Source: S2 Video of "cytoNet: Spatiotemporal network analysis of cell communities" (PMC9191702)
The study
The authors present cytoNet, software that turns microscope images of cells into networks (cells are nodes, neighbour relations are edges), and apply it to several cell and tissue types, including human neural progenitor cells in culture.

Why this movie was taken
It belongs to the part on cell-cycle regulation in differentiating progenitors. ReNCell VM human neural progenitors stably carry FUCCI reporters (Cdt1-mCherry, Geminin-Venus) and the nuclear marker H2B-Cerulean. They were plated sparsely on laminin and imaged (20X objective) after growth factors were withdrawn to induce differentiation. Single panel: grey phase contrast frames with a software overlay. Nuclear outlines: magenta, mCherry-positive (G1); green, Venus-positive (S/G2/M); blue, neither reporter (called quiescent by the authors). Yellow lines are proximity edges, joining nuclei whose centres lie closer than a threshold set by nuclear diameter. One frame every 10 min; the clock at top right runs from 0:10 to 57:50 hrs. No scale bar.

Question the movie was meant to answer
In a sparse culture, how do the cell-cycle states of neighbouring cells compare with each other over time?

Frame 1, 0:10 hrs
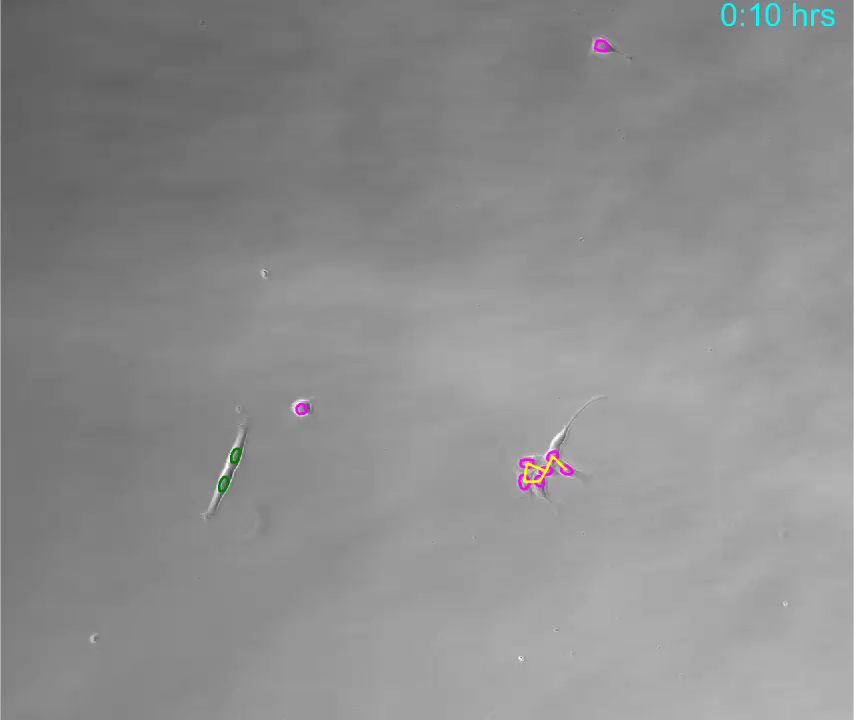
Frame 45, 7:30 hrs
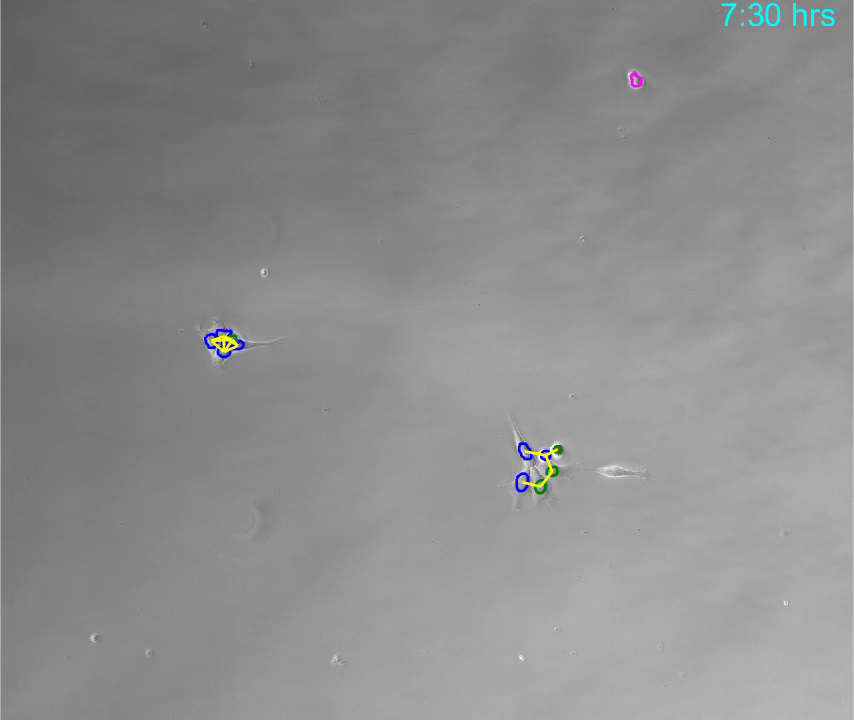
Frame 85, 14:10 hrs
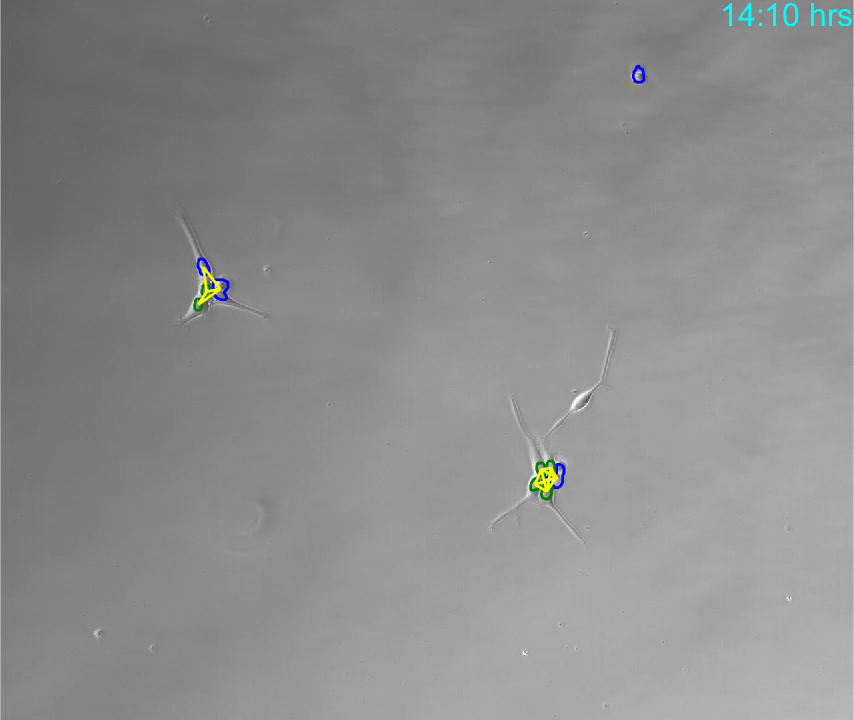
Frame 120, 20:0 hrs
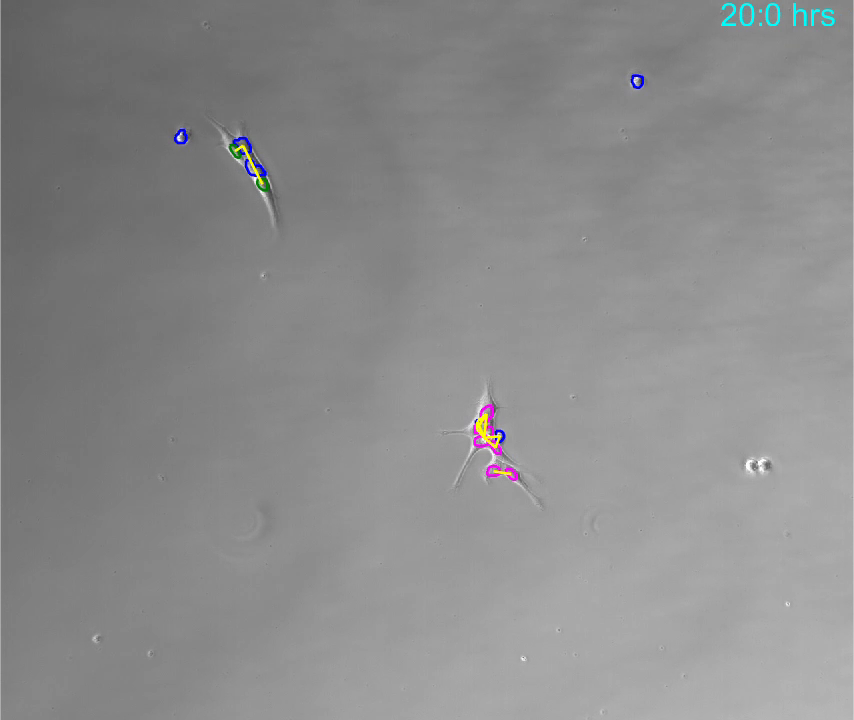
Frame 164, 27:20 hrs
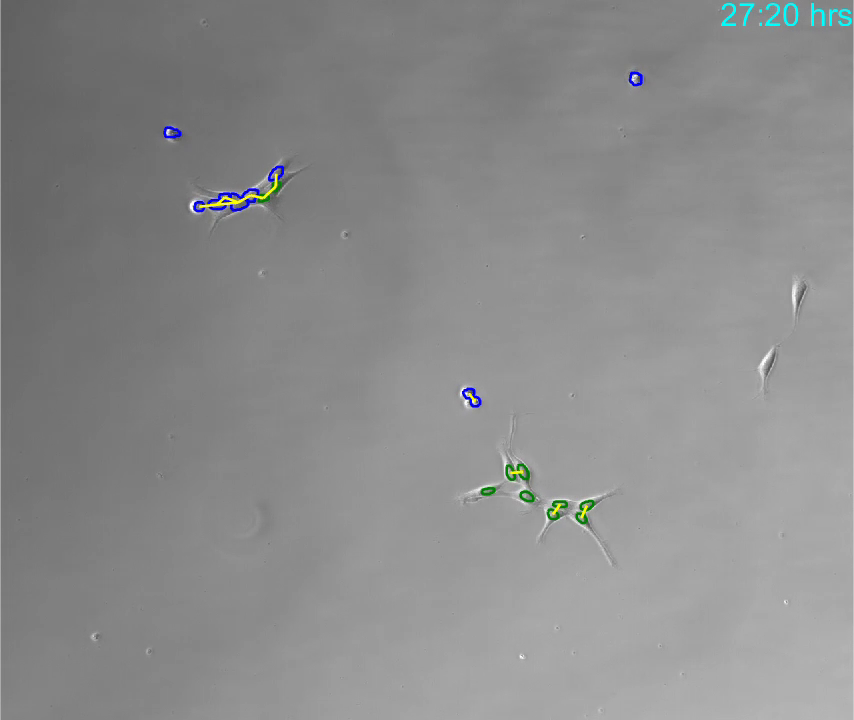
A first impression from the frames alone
One founder clearly carried Cdt1, yet its cluster never shows Cdt1 again in repeated cycles. Seen: the third founder is outlined Cdt1-positive at 0:10-1:40, goes dark by 3:00 and joins the pair. For the next 54 h the cluster stays dark or Geminin-positive, and by the earlier notes Cdt1 is at background even in the raw reporters, although Geminin returns near 12:00, 26:00, 40:40 and 56:30. A weak reporter can explain the pair's progeny but not this founder's, unless its line died or its first signal was marginal. Inference: these cells may instead re-enter the cycle with Cdt1 degradation still active, or with the reporter silenced. This lineage also slows least, so dark G1 may mark sustained drive to cycle rather than quiescence.

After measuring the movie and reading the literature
Red-marked founder probably died; dark cluster isn't descended
The one founder that clearly carried the red G1 marker (1 of 3) appears to have died within about ten hours without dividing, so the cluster that keeps cycling without red comes from the other two cells, which never showed it, perhaps because their red reporter is silent.

Two things could not be tested here: why the cluster is dark (no mCherry transcript, endogenous Cdt1 or raw H2B channel), and whether this happens in the dense movies (lineages not tracked). All that follows concerns one founder, one clone and one migrant cell.

The finding rests on a lineage argument. One of three founders clearly carried the Cdt1 reporter, yet the cluster never shows it again, so a weak reporter in the other two could not be the whole answer. The pixels support the first half and undercut the second.

The founder's red is real though modest. It is magenta until 2:40 and blue at 3:00; its red is 5-17 units, near the large cluster's median of 12.9. It then gains weak Geminin, the ordinary FUCCI order.

Its line then appears to end. At about 5:30-6:30 both bright Geminin cells divide, while a fifth nucleus stays weakly green. That green fades to background by 9:40. From about 9 h the same body is compact and phase-bright, and no daughter pair appears. It is shed at about 17-18 h. Four of five nuclei remain alive, all Geminin-positive, the number expected from one division of each pair cell. Overlapping nuclei during the first divisions leave some doubt.

The darkness is genuine. Dark nuclei average at most 1.4 red units against 24-54 in large-cluster magenta nuclei; 0 of 601 repeated measurements reach the large cluster's lower range. Against a wholly absent reporter, that average is slightly above zero in some periods, and green nuclei read mostly 3-9 red units, as they do in the large cluster. One cell left the dark cluster, cycled, and gave two dark nuclei among red neighbours. Four overlapping blue masks there read 8-59 units, which I attribute to spill-over without proof.

The likeliest cause, inferred, is a weak, absent or silenced mCherry-Cdt1 construct. The reporters were introduced separately on transposons, and some cells here lack H2B outlines while showing other reporters. The clone's later Geminin is dim, but its first-cycle Geminin was bright, so general weakness from the start is not supported. Active Cdt1 degradation stays possible without positive evidence.

The passages and Fig 2 of the source paper do not report this; the figure crops the large cluster only, and double-negative nuclei are called quiescent. The nearest opened paper reports dimmer red in cycling G1 than G0. What remains is a caution from one clone: a reporter-dark lineage can pass for quiescence.

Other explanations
1. Persistent Cdt1 degradation or near-absent G1 in this clone, about 0.12. For: it re-enters S repeatedly without red; Fucci red is weaker in cycling G1 than in G0 (PMC3774768); Geminin still worked well in the first cycle. Against: after the first divisions the daughters are dark in both reporters from about 7 h until Geminin returns at about 12 h, so a gap exists. Deciding test (mCherry mRNA, endogenous Cdt1) cannot be run on these files. 
2. The founder survived and its progeny went dark, about 0.1-0.15. For: overlapping nuclei at frames 34-48. Against: its green nucleus coincides with the phase-bright body; 5 nuclei become 4 living plus 1 debris body. 
3. Founder signal only at threshold, about 0.05-0.1. For: 5-12 units in the first eight frames. Against: 16-17 at frames 9-12, within the large-cluster magenta range. 
4. Very low but real mCherry in the clone (a form of the weak-reporter account). Compatible with the 1.0-1.4 unit averages; not excluded. 
5. Display scaling hides red. Rejected: other nuclei in the same frames show 24-54 units. 
6. Local environment suppresses Cdt1. Disfavoured by a single migrant (1 of 1), with tracking gaps.

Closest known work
Nearest opened: PMC3774768 (passages). Fucci Cdt1 red is several times stronger in G0 than in cycling G1. Same: low red with proliferation. Differs: their cycling G1 cells are dimmer, not at background, and it is not one clone. 
PMC3869926 (opened in part): random transgene integration often leads to silencing; insulators in piggyBac vectors prevent it. Same: vector family, silencing. Differs: cell type, no FUCCI. 
PMC11201299 (abstract only): CAG-driven piggyBac GFP silenced in rats. 
PMC7736809 (abstract only): mother-cell control of S-phase entry; bears on the rival. 
No Cdt1-dark cycling ReNcell clone was found in six searches. Left as new: only a practical caution, from one clone, that the quiescent label can be wrong.

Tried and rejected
Absolute red over time: rejected because S1 is display-scaled per frame. Vignetting and noise as gain calibrators: too coarse. A first segmentation run gave no output and was replaced. Automatic tracking of the migrant failed; it was followed by eye. Phase-bright pixel counts around the founder are noisy (15-32 at frames 45-51, then 29-137) and also high at frames 39-41 during mitosis, so they support but do not prove death. Isolated magenta bodies left of the large cluster drift out from it and were not counted as small-cluster cells. The top-right body flips between magenta (59 of 281) and blue: single-frame colours of dim bodies are unreliable. Dense-movie lineages were not tracked.

